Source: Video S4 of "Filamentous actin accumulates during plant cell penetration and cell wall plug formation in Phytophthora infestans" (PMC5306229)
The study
The authors use live imaging to follow the actin cytoskeleton of this oomycete, the cause of potato late blight, in germ tubes, in appressoria (infection structures formed at the swollen tip of a germ tube) and during plant cell infection.

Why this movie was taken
It is part of the description of appressoria formed on an artificial surface, with no plant cells present. The strain expresses Lifeact-eGFP, which labels filamentous actin (shown white on black); a limited amount of signal also faintly stains the cytoplasm and nucleus. Actin cables and dot-like actin plaques were already known in this organism. Single panel: an appressorium against the coverslip, with part of the hypha behind it. Spinning disk confocal; each frame is a maximum intensity projection of a Z-stack (0.5 µm steps), one every 30 s, clock 00:00 to 14:30 min. Scale bar 5 µm. The numbering of the supplementary captions is inconsistent, so a related appressorium movie with the same timing cannot be fully excluded.

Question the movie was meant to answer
How do the outline of the appressorium and the distribution of filamentous actin in it and in the adjoining hypha behave over about 15 min?

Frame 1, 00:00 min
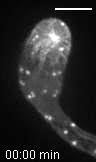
A Phytophthora infestans germ tube has stopped growing as a simple tube and swollen at its tip into an appressorium, the cell that normally presses onto a leaf and drives a narrow peg through the cuticle and wall. Penetration needs adhesion, turgor and wall material delivered to one chosen spot. Here there is no plant, so any actin order must come from the cell itself or its contact with the coverslip.

Filamentous actin is already strongly polarised. Lifeact concentrates in a star-shaped aggregate about 1.5 µm across, set back from the distal edge, with fine filaments and a hazy meshwork spreading around it and rearward. In other work on this species, touching glass turns the tip actin into an aster whose cables radiate from the contact point, proposed to scaffold the tip under load as well as guide vesicles (PMC9187236). This aggregate is therefore probably a contact site, but the projection hides its depth, so contact is not shown. The basal half and hypha instead carry discrete plaques, many along the cell margin and presumably cortical, while faint cables run lengthwise in the hypha. The even grey filling the base and continuing through the neck is probably mostly probe in the cytoplasm.

The coming minutes test whether this aggregate persists, whether plaques stay put, and whether the appressorium still expands.

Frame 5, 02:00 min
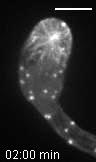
The appressorium keeps its actin focus within about half a micrometre while rebuilding the filaments around it, which suggests a maintained organising site rather than a stable clump. The aggregate becomes dimmer and more diffuse by about 01:00, then brightens again at the same site. By 02:00 the hazy meshwork has given way to clearer cables radiating like an aster toward the distal dome, flanks and rear. Local nucleation with bundling, or gathering of existing filaments by myosin, could produce this; Lifeact cannot separate them. Some of the dimming may come from filaments shifting in depth between stacks.

Actin plaques behave differently. Most in the basal half and hypha can be followed throughout, moving only fractions of a micrometre, as expected if they are anchored at the cortex. A bright plaque-like spot beside the aggregate, briefly joined to it by a strand, dims to a weak remnant at the same place by 02:00, so its F-actin content can change within a minute even where the position is kept.

The interior of the hypha just behind the neck starts to darken while the appressorium's base keeps its level, so cytoplasm there is probably thinning or being displaced. The appressorium's outline barely changes, so this remodelling occurs without obvious expansion.

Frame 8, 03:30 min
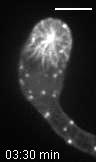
The appressorium is strengthening its actin aster, so the aggregate behaves as an active centre of filament assembly or gathering. Between 02:00 and 03:00 the focus grows from a compact star into a larger mass covering more than twice the area. Cables toward the base thicken and by 03:30 reach roughly half a micrometre farther back. Plaques and the basal cytoplasm do not brighten with it, which argues for local accumulation of F-actin over a general rise in signal. New polymerisation, bundling or myosin-driven gathering would all fit. If the cables carry vesicles, the arrangement could funnel material to or from one site, but no cargo is labelled.

The focus also drifts roughly 0.7 µm sideways and changes shape, so the organising site is maintained but mobile.

The cables still stop near mid-appressorium, where the basal plaque zone begins. Most plaques persist with small shifts, including the bright spot at the distal shoulder, while a close pair at the neck becomes one unresolved spot. The outline remains essentially unchanged.

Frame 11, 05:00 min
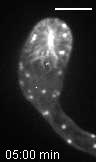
The appressorium is recasting its actin aster from a compact focus into a dense longitudinal bundle. By 04:00 the aggregate has stretched obliquely; by 05:00 it is a rod roughly 3 µm long, aligned with the cell's long axis and tapering toward the dome. Cables toward one rear flank thin as the rod sharpens, so bundling of existing filaments is a plausible cause, although new polymerisation or tilting of the structure in depth would also fit.

Bright plaque-like foci also build up at the distal flanks. One intensifies by 04:00; by 04:30 the spot that had dimmed beside the aggregate at 02:00 is bright again in nearly the same place; and another becomes prominent at 05:00. A plaque site can therefore lose and regain much of its F-actin, which fits a lasting cortical site that recruits filaments repeatedly. Farther back, one basal plaque and one in the hypha disappear by 05:00 while another appears at the far end of the visible hypha, perhaps having moved into view, so plaques last for minutes but do turn over, unless some leave the imaged depth. The ringed specks in mid-appressorium look like image artefacts, not new plaques.

The outline still does not expand.

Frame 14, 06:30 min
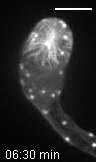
The appressorium is loosening its actin rod back into an aster, so the longitudinal bundle was a temporary state of the organising site. The rod persists at 05:30, then thickens by 06:00 as cables fan toward the dome and base. By 06:30 its core is dimmer and branched, with strong cables running to one flank and rearward. Unbundling, disassembly at the core with regrowth outward, or tilting in depth could each explain this.

The distal plaques are also remodelled. One elongated flank plaque resolves into two spots, and the shoulder plaque gains a tail along the margin. On the opposite flank, a plaque fades, then returns compact with a strand pointing to the aster, hinting at a link.

The hypha behind the neck is losing cytoplasmic signal: its interior is now about 40% below the starting level, while the appressorium's base has not dimmed, so bleaching cannot explain it. Cytoplasm is probably drawing toward the appressorium, or being displaced by an expanding, unlabelled vacuole. Several hyphal plaques shift up to about half a micrometre the same way although the hyphal walls stay put, so plaques may travel with the cytoplasm or cortex. Basal plaques persist. The appressorium still does not visibly expand.

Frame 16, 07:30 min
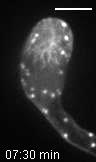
The appressorium is taking its actin aster apart, the deepest loss of the focus so far. By 07:00 the thick cables to one flank have frayed into a fine meshwork, leaving a rod about 1.5 µm long. By 07:30 only a faint branched core remains, with thin cables still reaching rearward. Net disassembly or dispersal of bundles would fit. The earlier dimming reversed, so this may be another cycle.

Distal plaques on both flanks meanwhile hold steady or brighten, which argues against bleaching or general defocus and shows that plaques do not depend on a strong aster. Actin freed from the aster might feed them, but that is a guess. The strand from one plaque toward the aster is no longer clear, weakening the suggested link.

Two plaques in the middle of the visible hypha move another half micrometre toward the appressorium, while the one at the neck and those farthest back barely move. The hyphal wall shifts only about 0.1 µm, so these plaques are moving along the hypha, not being carried with the whole cell, although they remain discrete. The outline remains stable.

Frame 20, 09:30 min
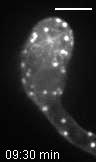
The appressorium's distal F-actin now lies more in plaques than in cables, and a weak new aster is starting. The rearward cables remain at 08:00 but are largely diffuse haze by 09:00. Over the same period, a plaque appears beneath the distal flank at 08:00, another at the dome margin from 08:30 and a third in mid-appressorium, all compact and bright by 09:30. The third emerges at the end of a short strand that breaks up as the spot brightens, so it may form by local cable collapse or by new nucleation at a cortical site. The opposite timing is compatible with transfer of actin from cables to plaques, but a common regulator or a change in imaged depth could also explain it.

By 09:30 a small star returns about half a micrometre from the last core, supporting the cycle suggested at 07:30, though its bright area is only about a tenth of the focus at 06:00. The cable along the hyphal margin also dims, while most basal and hyphal plaques persist. The dome still does not advance.

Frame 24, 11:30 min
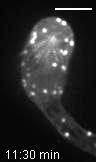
The appressorium rebuilds an actin aster almost where the last one faded, supporting a lasting organising site, but this version is much weaker: its bright core stays well under a quarter of the area seen at 03:30 or 06:00. From the small star, cables extend toward the dome at 10:00. By 10:30 one thick cable, nearly 3 µm long, runs to the flank beneath the plaque cluster. It then frays, and by 11:30 a broader focus has many fine cables running rearward. Polymerisation from the focus or capture and bundling of existing filaments would both fit.

The distal plaques are not used up as the aster returns: a marginal one grows from faint to very bright while its inner neighbour shrinks, and another brightens behind them. This weakens the aster-to-plaque exchange suggested at 09:30. Strands reach toward two rear-flank plaques, but the projection cannot prove contact.

The hypha meanwhile loses plaques: the one at the neck fades within about a minute, and another farther back is gone by 11:30, through disassembly or movement out of view. With the neck interior now dimmer too, the denser cytoplasm ends more sharply at the appressorium's base, where four plaques have come into line across the cell. The outline remains stable.

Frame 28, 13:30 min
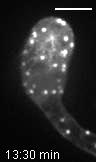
The appressorium runs another loss-and-return cycle of its actin aster, and turns one strand's position into a new plaque. The focus dims at 12:00 and is little more than a faint lengthwise streak by 12:30, though two thick cables remain toward one rear flank. These cables can therefore briefly outlast a bright focus. By 13:00 a compact core has re-formed at almost the same site with a rearward cable, a quicker recovery than before.

The flank cables then dissolve into haze. One leaves a short strand with a brighter end at 13:00, and by 13:30 a compact bright plaque sits there, about 3 µm from the core. This repeats the strand-to-spot sequence seen around 09:00, supporting local cable collapse or nucleation at the strand's end. Since the aster is growing meanwhile, this needs no cell-wide exchange between the two pools.

Existing plaques also remodel: the elongated flank cluster separates, and another plaque resolves into two. Most basal and hyphal plaques persist, and the outline does not expand.

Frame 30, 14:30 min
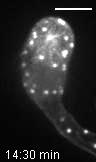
The appressorium is rebuilding its actin aster again, and the recovery that began at 13:00 ends in the strongest focus since 07:00, though its bright area is only about a third of that at 03:30 or 06:00. The compact core stretches into an oblique rod by 14:00, then thickens into a bright wedge with a cable reaching about 2 µm toward the distal shoulder. The single rearward cable meanwhile gives way to a finer fan, then mostly haze. Polymerisation at the core, or bundling and gathering of existing filaments, could explain this.

The plaque that formed at the strand's end persists, so it is more than a momentary bright point. Most distal plaques stay bright while the aster grows, again arguing against simple exchange between the pools. Faint spots appear at the dome margin, perhaps new plaques, while one hyphal plaque dims. Behind the row of plaques at the base, the neck and hypha have lost much of their cytoplasmic signal.

Over 14.5 minutes the dome barely advances while distal F-actin is repeatedly remodelled around a mobile but recurring centre. Without a plant cell, pressure against the coverslip is the likeliest cue, since glass contact induces such asters in this species (PMC9187236). If so, the fading and return could reflect changing contact force, but force, secretion and penetration are not measured here.

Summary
The appressorium divides its F-actin between a changeable distal aster and longer-lived plaques. The aster is a star at 00:00, radiates strong cables to the dome, flanks and rear by 03:30, becomes a rod around 05:00 and fades by 07:30. It returns from 09:30 at almost the same site but much weaker, fades again near 12:30, and by 14:30 has regained about a third of its earlier bright area. In this species glass contact induces asters centred on the contact point, proposed to scaffold the tip under load (PMC9187236). That is the likeliest reading here, although the projection does not show contact.

Meanwhile plaques accumulate distally, from about three clear ones at 00:00 to five at 07:30 and ten or more from 11:30. At least two appear where strands break up, and one site dims and brightens again. The aster can regrow while plaques stay bright, so the pools do not simply trade actin.

The hypha empties of cytoplasmic signal behind the appressorium. Its interior falls about 40%, mostly by 06:30, and the neck follows later, while the base keeps its level. Cytoplasm is probably withdrawing into the appressorium or being displaced by a vacuole.

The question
The movie answers this clearly for the projected outline and partly for the actin in depth. The outline is nearly constant: the dome advances about 0.2 µm, the distal part widens from about 6.7 to 7.0 µm, and the base and adjoining hypha shift sideways about 0.4–0.5 µm, with no outgrowth. F-actin stays polarised but is remodelled throughout. Cables and aster remain in the distal half (00:00, 03:30, 07:30, 11:30, 14:30), while the base and hypha carry mainly plaques, with faint cables in the hypha. Distal plaques multiply, most plainly from 07:30 to 11:30. Projection hides growth away from the coverslip and contact with it, and one cell cannot show how general this is. Another appressorium filmed in the study has many plaques but no comparable distal aster, so the aster is not a fixed feature of the cell type.

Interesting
1. Distal plaques increase about threefold while basal numbers change little. Plaques in this organism are long-lived and presumably not endocytic (PMC6033456), so a role in the cortex or wall is more likely, but this is a guess. I am confident of the increase in this projection, not of its function. Imaging plaques with wall and membrane dyes would test it.

2. Several hyphal plaques end 1–2 µm nearer the appressorium, more than the hyphal wall moves (under about 0.5 µm, and sideways), so they probably travel with the withdrawing cytoplasm or cortex. In another hypha of the study, plaques disappear with retreating cytoplasm before a plug forms. A separate cytoplasmic marker, a vacuole dye and surface-bound beads would show what moves.

3. Four plaques come into line across the appressorium's base, at the edge of the denser cytoplasm, by about 11:30 and stay there. This could mark the retreat boundary or precede a plug, but the study's plug recording shows a continuous actin band across the hypha, not a row of dots, and no band appears here. Longer imaging with a wall stain would show whether a cross-wall follows.

